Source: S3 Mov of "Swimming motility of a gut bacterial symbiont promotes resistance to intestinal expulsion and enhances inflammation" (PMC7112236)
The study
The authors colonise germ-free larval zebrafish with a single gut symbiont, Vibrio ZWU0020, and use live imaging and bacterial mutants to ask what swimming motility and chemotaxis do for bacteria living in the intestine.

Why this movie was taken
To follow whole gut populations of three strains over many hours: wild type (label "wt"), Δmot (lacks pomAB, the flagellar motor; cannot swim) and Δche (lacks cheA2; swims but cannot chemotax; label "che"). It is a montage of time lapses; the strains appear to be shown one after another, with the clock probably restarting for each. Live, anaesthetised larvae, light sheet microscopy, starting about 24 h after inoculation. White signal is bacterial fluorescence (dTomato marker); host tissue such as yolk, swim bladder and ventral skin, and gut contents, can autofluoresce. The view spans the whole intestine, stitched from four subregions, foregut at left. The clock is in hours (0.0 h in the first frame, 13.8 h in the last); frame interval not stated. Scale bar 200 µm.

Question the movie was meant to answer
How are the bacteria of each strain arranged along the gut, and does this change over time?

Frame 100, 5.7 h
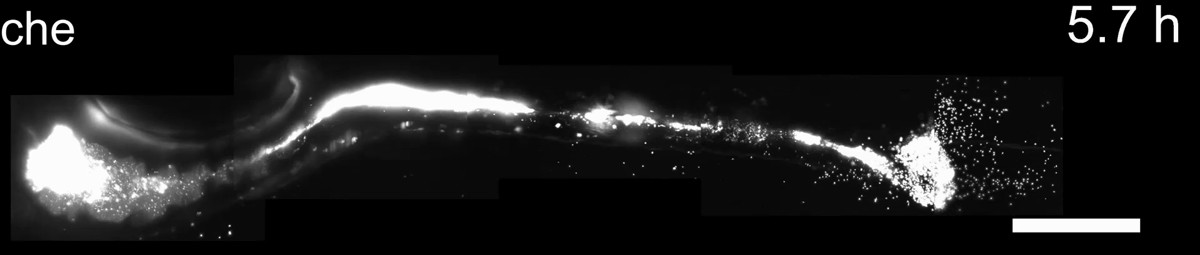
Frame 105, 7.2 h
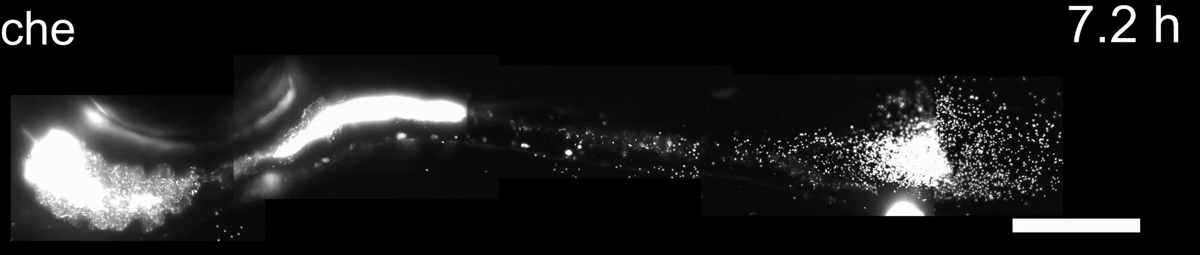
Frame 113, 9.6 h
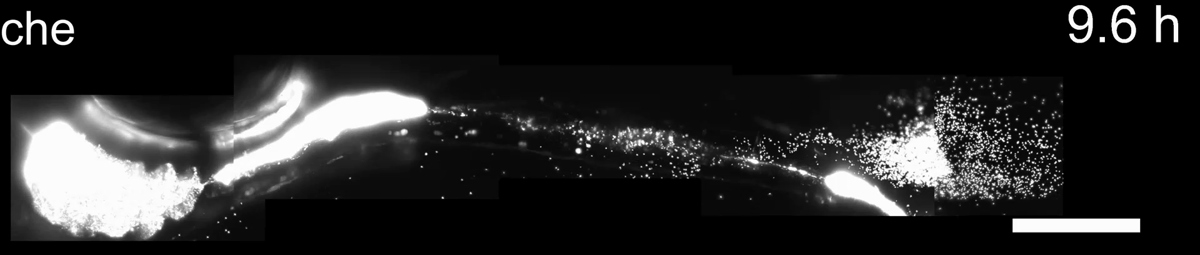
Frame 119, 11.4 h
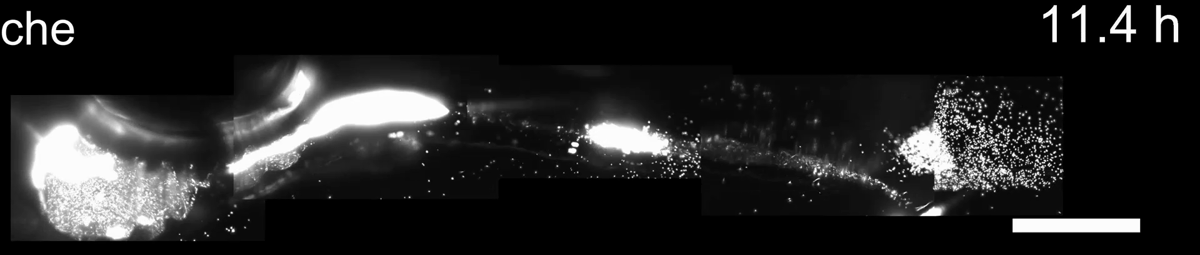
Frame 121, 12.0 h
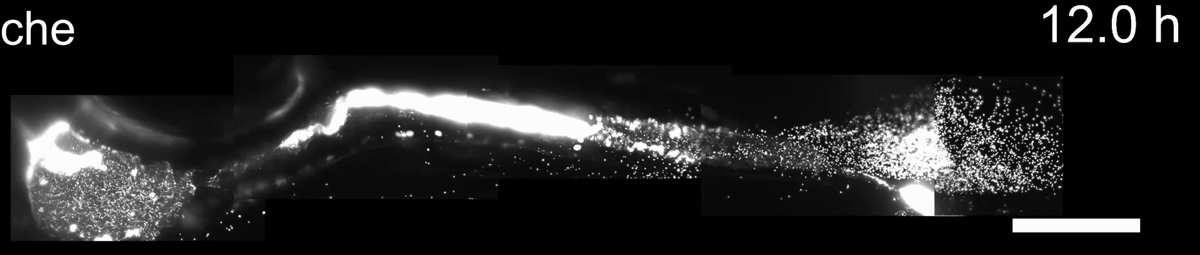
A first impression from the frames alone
The distal gut moves away from the expelled cloud, then partly returns. Seen in frames: up to about 5.1 h the hindgut strand ends at the cloud. From 5.7 h, as the first large strand is extruded, the hindgut track lies progressively farther ventral. By 8.4–9.6 h it runs roughly 100 µm below its early position (estimated from the scale bar), while the bulb hardly moves and the cloud stays near the old vent position. By 13.8 h the hindgut strand lies closer to its early height again. Inference: the tail or hindgut bends or rotates, and the cloud is anchored in the mounting gel rather than to the body. My notes placed the specks headward of the vent on the ventral side, but late in the movie many may lie beside or dorsal to the gut. The shift could be posture, growth, gel movement, or a host response to the bulky mass in the hindgut.

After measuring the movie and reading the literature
Fish body tilts, leaving its expelled bacteria behind
In one of seven gel-mounted fish larvae checked, the body behind the swim bladder swung about 6 degrees belly-ward in two sudden steps and later swung back, while most traceable specks of expelled bacteria outside it did not follow.

What could not be tested comes first: there are only projections, so neither the depth of the specks nor body roll is known, and 0.3 h sampling cannot show what moved first. The finding rests on one Δche fish; of seven time-lapsed fish in the four movies, only this one shows a stepped swing.

The first reader saw the hindgut leave the cloud of expelled bacteria and later come back. This is real, and it is the body that moves, not just the gut. A faint line under the gut, probably ventral skin, drops abruptly between frames 99 and 100 and again between 104 and 105. The total is 47 µm in the midgut region and 87 µm nearer the vent, growing along the body as in a 6° swing from near the swim bladder. The gut falls with it. A line behind the vent jumps 45 px at the first step, as predicted. The swim bladder edge stays within a pixel or so.

The expelled specks mostly do not follow. Behind the vent and below the midgut, about half can be matched one by one, with no ventral shift at either step, far above chance. At the first step they did shift some 6 µm tailward. Dorsal to the hindgut the specks stay at the second step, but at the first they cannot be matched; a weak image match there was even body-like. Near the vent the cloud was therefore stirred or partly carried. A stage or stitching fault would not split specks from body within one tile. From frame 120 the line rises and regains its frame-98 level at x=560, with some late upward shift of the swim bladder too.

The cause is open. Both down-steps coincide with masses entering or leaving the hindgut (r=0.35, rank p=0.02, one fish). But the return starts before the largest loss, other transits have no large step, Δmot expels a great mass with at most 3 px of shift, and wild type drifts smoothly. S7 sinks and rises smoothly by about 30 px. S5 shows only small shifts; S6 moves once as a whole, swim bladder included. Mount displacement or a spontaneous posture change leads; a link to expulsion is weak.

The paper describes expulsion and agarose mounting, and I found no body movement in its text or Figs 2-5. The same group earlier discarded time points for sample drift (PMC4961409). The use of this result is a caution: in this movie, position in the image is not position along the fish, and late specks over the gut may lie outside it.

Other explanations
1. Stitching or stage error: 0.02. Tile edges fixed, displacement continuous across the x=700 seam, specks and body disagree inside single tiles.
2. Gut moving inside a still body: 0.04. Ventral line and post-vent line move by matching amounts.
3. Body roll: may contribute (0.1); roll alone does not predict a linear increase from a pivot. Not measurable without depth.
4. Growth or swelling: not the main cause; steps within 0.3 h and a reversal. The wt line does drift smoothly from the gut (123→178 at x=550), a different slow process.
5. Expulsion causes or accompanies the swing: about 0.2. For: both down-steps coincide with hindgut loading or emptying (saturated pixels 32→347 at 99→100; 267→19 at 104→105), much of the return with the big loss at 122→123; r=0.35, circular-shift rank p=0.02, one fish. Against: the return began before that loss; transits at frames 113 and 118 have no large step; the Δmot expulsion moved the line ≤3 px; S5 fish 2 has material at the vent yet moved ≤1 px between samples. S6 had one abrupt shift, but of the whole field, swim bladder included (-30 and -33 px, then +16), not a pivot.

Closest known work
Nearest: PMC4961409 (opened, passages), same group and method: time points were removed by hand when "sample drift" or cluster motion prevented counting. Same: sample movement in overnight gut imaging is known. Left as new: only the geometry and size of one such movement (6° pivot, two steps, return) relative to a cloud of expelled cells that stays.
PMC13229379 (opened, passages): same mounting in 0.7% agarose; no body movement in the passages returned.
PMC12537788 (opened, passages): quantifies rotation and displacement of mounted larvae in agarose slots; no gut bacteria.
PMC4657007 (abstract only): C. elegans couples defecation with locomotion; a lead, not fish.
PMC7112236 is the source.

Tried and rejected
Viterbi line tracking locked onto the tile edge; replaced by seeded ridge tracking checked on kymographs, seeds placed by eye at a few frames. Swim bladder registration hit its search limit, and ridge tracking at x=120 and 150 hit the tile edge; only x=180 worked. Late line points at x≥650 after frame 120 are discarded. Matching of gut and pigment spots as the body control was weak but body-like (12 and 19 px ventral, about 20% matched, chance 10-12%). wt tracking at x=700 jumped to the gut, so its kymograph is used. S6 speck matching is at or near chance and drifts to large shifts, so it says nothing.

